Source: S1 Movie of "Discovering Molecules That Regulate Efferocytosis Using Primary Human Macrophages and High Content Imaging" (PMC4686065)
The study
The authors grow macrophages from blood monocytes of healthy human donors, add apoptotic Jurkat T cells, and use automated imaging to measure how many are taken up per macrophage, so that antibodies can be compared for their effect on this uptake.

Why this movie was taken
It is a live-imaging companion to the fixed, stained images of the 30 minute co-culture used in the assay. Macrophages are unstained and seen in grey transmitted light; the caption draws attention to the one in the centre of the field. Jurkat cells (made apoptotic with staurosporine in the standard protocol) carry pHrodo, a pH-sensitive dye that is brighter in acidic surroundings, shown in red. Single panel; six time points about 5 min apart over about 30 min, each probably repeated in the file. A clock is printed at top right and scale arrows at lower left, whose numbers are hard to read. Donor, cell ratio and any IFN-γ treatment are not stated for this movie.

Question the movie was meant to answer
What happens between the macrophages and the labelled Jurkat cells during the co-culture, and when?

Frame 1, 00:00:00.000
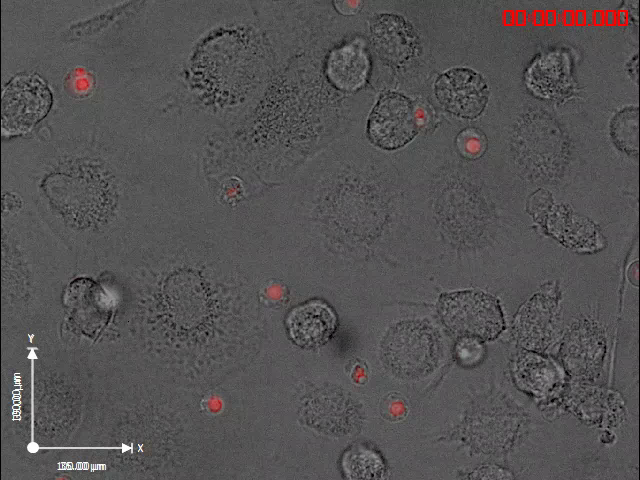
The macrophages here are professional scavengers, about to be tested on how they find, grip and swallow dying cells (efferocytosis). In other work, apoptotic cells expose phosphatidylserine, macrophage receptors bind it directly or through bridging proteins, and Rac-driven actin pushes a cup of membrane around the target. The sealed phagosome then acidifies as proton pumps arrive and it fuses with lysosomes, which should brighten pHrodo. The antibodies being screened could alter any of these steps.

The macrophages are already attached but vary in form: some are spread thin around a granular centre with fine fringes, while others are compact and rounded, probably less spread or differently activated. The Jurkat cells are much smaller, and several hold pHrodo in a compact core or in separate clumps, which fits apoptotic shrinkage and fragmentation.

Most labelled Jurkat cells still lie free between macrophages, so their signal is baseline dye fluorescence, perhaps raised by acidification of the dying cells, and cannot by itself mean uptake. One sits against a rounded macrophage in the upper part of the field, and another lies at the margin of a thinly spread one. These look like contacts, though a single plane cannot tell binding from early engulfment. Position and later brightening must be judged together.

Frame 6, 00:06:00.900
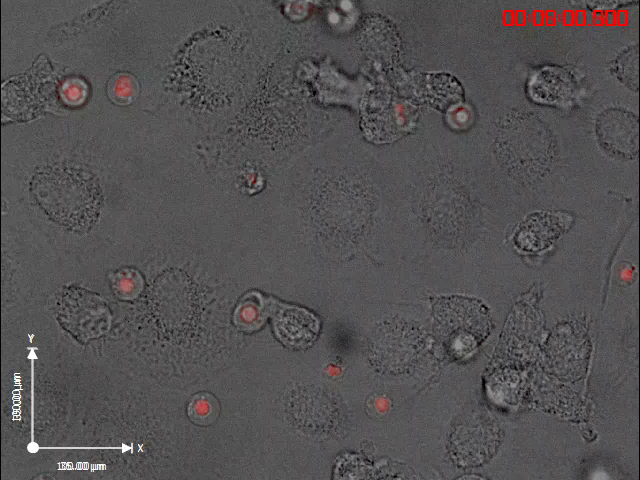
Within about five minutes, several macrophages have moved from waiting to capture, and the compact ones are doing most of it. The central macrophage has stretched a broad neck toward a labelled Jurkat cell, probably the neighbour it had not yet touched, and a curved rim now partly surrounds this target. This looks like a phagocytic cup, probably driven by actin assembly where receptors engage the dying cell's surface, although a single plane cannot show whether it has sealed.

In the upper cluster, macrophages have changed shape and come together. The Jurkat cell that sat against one now has its pHrodo within that macrophage's outline, suggesting engulfment, while a nearby Jurkat cell, previously free, touches the tip of a neighbour. The left-edge macrophage has also extended to touch a target.

pHrodo has not brightened in these targets, so capture precedes any detectable acidification. Spread macrophages are less decisive. The small fragmented Jurkat cell beside the upper one has slid along its margin by more than its own width but still touches it, and another Jurkat cell has settled between a lower-left macrophage and its spread neighbour.

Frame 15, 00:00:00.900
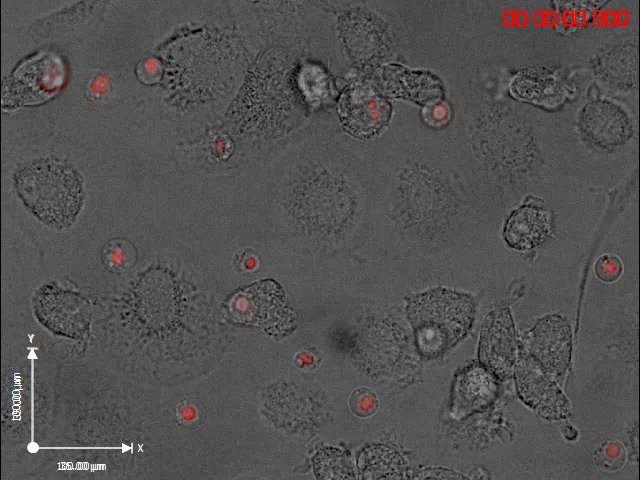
The central macrophage has gone from gripping its target to taking it in. The neck has shortened into the cell body, and the Jurkat cell now lies inside one continuous outline, at the end that reached for it. This supports the earlier phagocytic cup reading: the rim probably closed while actin and myosin drew the target inward, although one plane cannot prove sealing. The step falls at about 10 min.

The left-edge macrophage has likewise wrapped its target, whose pHrodo now looks patchier. In the upper cluster, the macrophage with internal pHrodo has rounded up around two clumps, while its neighbour still holds a Jurkat cell at the surface, so binding does not immediately lead to ingestion.

The central target's pHrodo is, if anything, fainter than at 5 min, so strong acidification is not yet evident there. The spread macrophages differ. The lower-left one has lost contact with the Jurkat cell beside it, so that hold was loose, whereas the small fragmented Jurkat cell on the upper one now lies within its thin fringe. Newly arrived Jurkat cells lie near the central macrophage and against another spread one.

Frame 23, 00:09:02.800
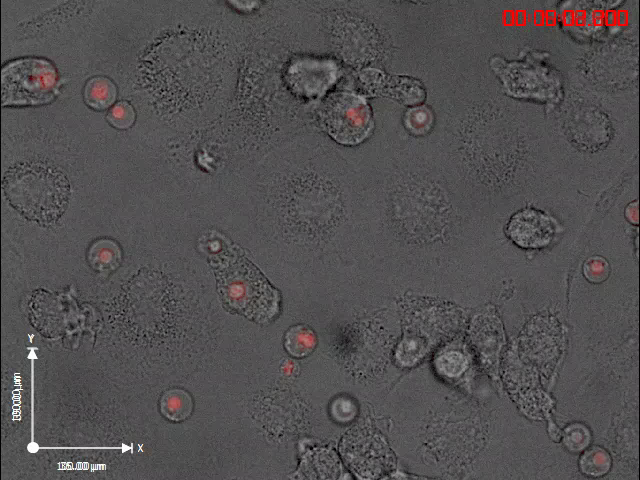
The central macrophage is now hunting again while still carrying its first meal, so one uptake has not exhausted its capacity. It has elongated and sent a narrow extension around a second, smaller body, probably the small Jurkat cell that lay just beyond it, though most of that cell's pHrodo is gone from view. The first target sits deeper in the macrophage, which strengthens the case for ingestion, probably with cytoskeletal transport of the phagosome. Serial capture requires membrane and actin to be redeployed at a new site. Whether the second target is sealed in remains unclear.

Acidification may be starting. pHrodo has nearly doubled in the central and upper-cluster cargo and risen slightly in the left-edge cargo, while the tracked free and surface-bound Jurkat cells dimmed. The central cargo is still no brighter than many free Jurkat cells, so this is only a first hint. The cluster neighbour's Jurkat cell is still held at its tip, showing prolonged binding.

The Jurkat cell against one spread macrophage has come away and pairs with another free one. On the upper spread macrophage, the small fragmented Jurkat cell keeps its place but has lost nearly all visible pHrodo, perhaps through dye loss, breakdown or a focus change.

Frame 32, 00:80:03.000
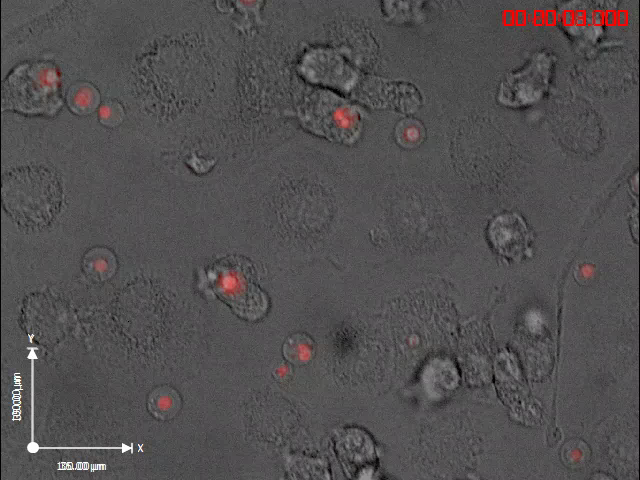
The captured Jurkat cells now seem to be in acidic compartments. pHrodo has roughly tripled in the central macrophage, forming a larger, brighter core with a diffuse halo, and nearly doubled in the upper-cluster one. Most free Jurkat cells change by about a tenth or less, so a general focus or exposure change is an unlikely cause, although dye packed together by compaction could contribute. Phagosome acidification is now likely, probably through proton pumping and early lysosome fusion. The strong rise comes at about 20 min, roughly 10 min after the central target came inside; the left-edge cargo has not followed.

The central macrophage has also pulled in its extension and shortened, probably by actomyosin contraction. The second target is no longer distinct: a pale body remains at that edge without clear pHrodo, so ingestion is unproven.

The left-edge macrophage, its first target still inside, now lies almost against one of the paired free Jurkat cells. The long-held Jurkat cell in the upper cluster stays outside, its contact with the macrophage's tip now narrow. In the lower-right group, a spread macrophage that had a pale body at its margin now shows only a small spot with faint pHrodo.

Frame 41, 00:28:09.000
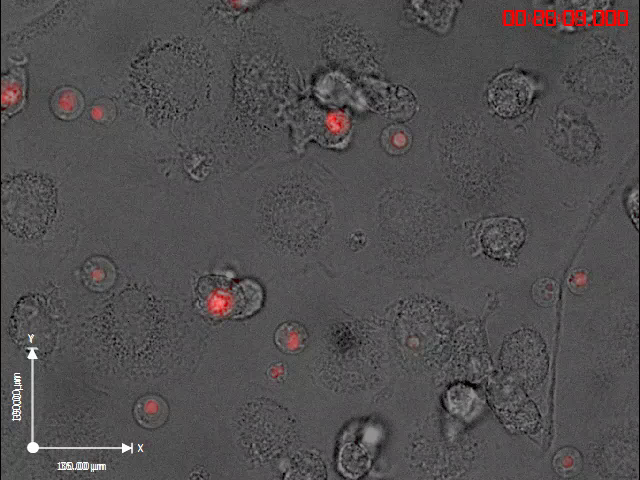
The macrophages that have eaten are now processing their cargo rather than catching more. pHrodo rises again by about half in the central and upper-cluster macrophages, and the left-edge cargo, though cut by the edge of the field, now brightens by at least as much. Most free Jurkat cells dim by about a tenth. A rise confined to ingested cargo over another step makes a passing focus effect unlikely and strengthens the case for phagosome acidification, probably from continued proton pumping and lysosome fusion. The left-edge phagosome seems to follow the same course later.

The central macrophage has rounded into two lobes, one holding pHrodo and one pale. The pale lobe could be its own cell body or the second target, and a small refractile body sits at the margin between them, so a second meal remains unproven. The upper-cluster macrophage has instead spread a ragged margin, probably by renewed actin protrusion.

The left-edge macrophage has withdrawn from the paired Jurkat cells, so that close approach did not become a capture. The Jurkat cell in the upper cluster still rests against its neighbour's tip, bound but not eaten. By about 25 min, uptake is uneven: a few compact macrophages carry bright cargo, while most spread ones show little or none.

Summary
Macrophages clear dying cells by gripping them, closing membrane around them and acidifying the resulting phagosome. At the start, most labelled Jurkat cells lay free with baseline pHrodo. By about 5 min the central macrophage had stretched a probable phagocytic cup around one target, and an upper-cluster macrophage held pHrodo within its outline. By about 10 min the central and left-edge targets appeared internal. At about 15 min the central macrophage carried its first target deeper while reaching around a small, faintly labelled body, whose fate stayed unproven. pHrodo in ingested cargo began to rise at about 15 min while the tracked outside Jurkat cells dimmed, roughly tripled in the central macrophage by 20 min, and rose by about half again by 25 min. The upper-cluster cargo rose steadily over the same steps, and the left-edge cargo brightened clearly only at the end. This probably reports proton pumping and lysosome fusion. Actin and actomyosin probably drove the reaching and rounding, but neither was labelled. The overlapping clock digits fit steps of 5 min, ending at about 25 min.

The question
The movie answers the question partly. Capture is clear: the central macrophage goes from no contact (0 min) to a cup (about 5 min) to carrying its target inside its outline (about 10 to 15 min). The left-edge and upper-cluster macrophages also take up targets. Brightening confined to ingested cargo, hinted at by 15 min and strong by 20 min, supports acidification roughly 5 to 10 min after apparent engulfment of the central target, with a longer lag in the left-edge macrophage. In other work, initial phagosome acidification can occur within minutes of engulfment [PMC9184625]. The movie cannot fix the moment of sealing, because it shows a single plane at 5 min intervals, and the lag is therefore coarse. Compaction or focus could contribute to brightening. It also cannot show which receptors act, or how uptake compares across conditions.

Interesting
1. Compact macrophages made the clear captures, while thinly spread neighbours gave mixed outcomes. Two let touching Jurkat cells go, but one kept a small fragmented Jurkat cell at its thin periphery from 0 to 25 min, and that cell lost its pHrodo between 10 and 15 min. They may differ in activation, receptors or mobility. Few cells were sampled, so my confidence is moderate. Tracking many macrophages, then staining for MerTK and polarisation markers, would test it.

2. One upper-cluster Jurkat cell stayed at a macrophage's tip from about 5 to 25 min without being eaten, its contact narrowing after 15 min. Binding may have lacked an engulfment signal, perhaps because the target exposed too little phosphatidylserine. Prolonged contact is well supported; the cause is a guess. Live annexin V imaging and phosphatidylserine blocking would test it.

3. A spread macrophage in the lower-right group has a pale round body at its margin or over it from 0 to 15 min, then only a small, faint pHrodo spot at 20 and 25 min. This could be uptake of a poorly labelled cell, which would go undercounted, followed by its breakdown, or a body lying above and leaving focus. Confidence is low. Confocal stacks with a second, pH-insensitive Jurkat dye would distinguish these.

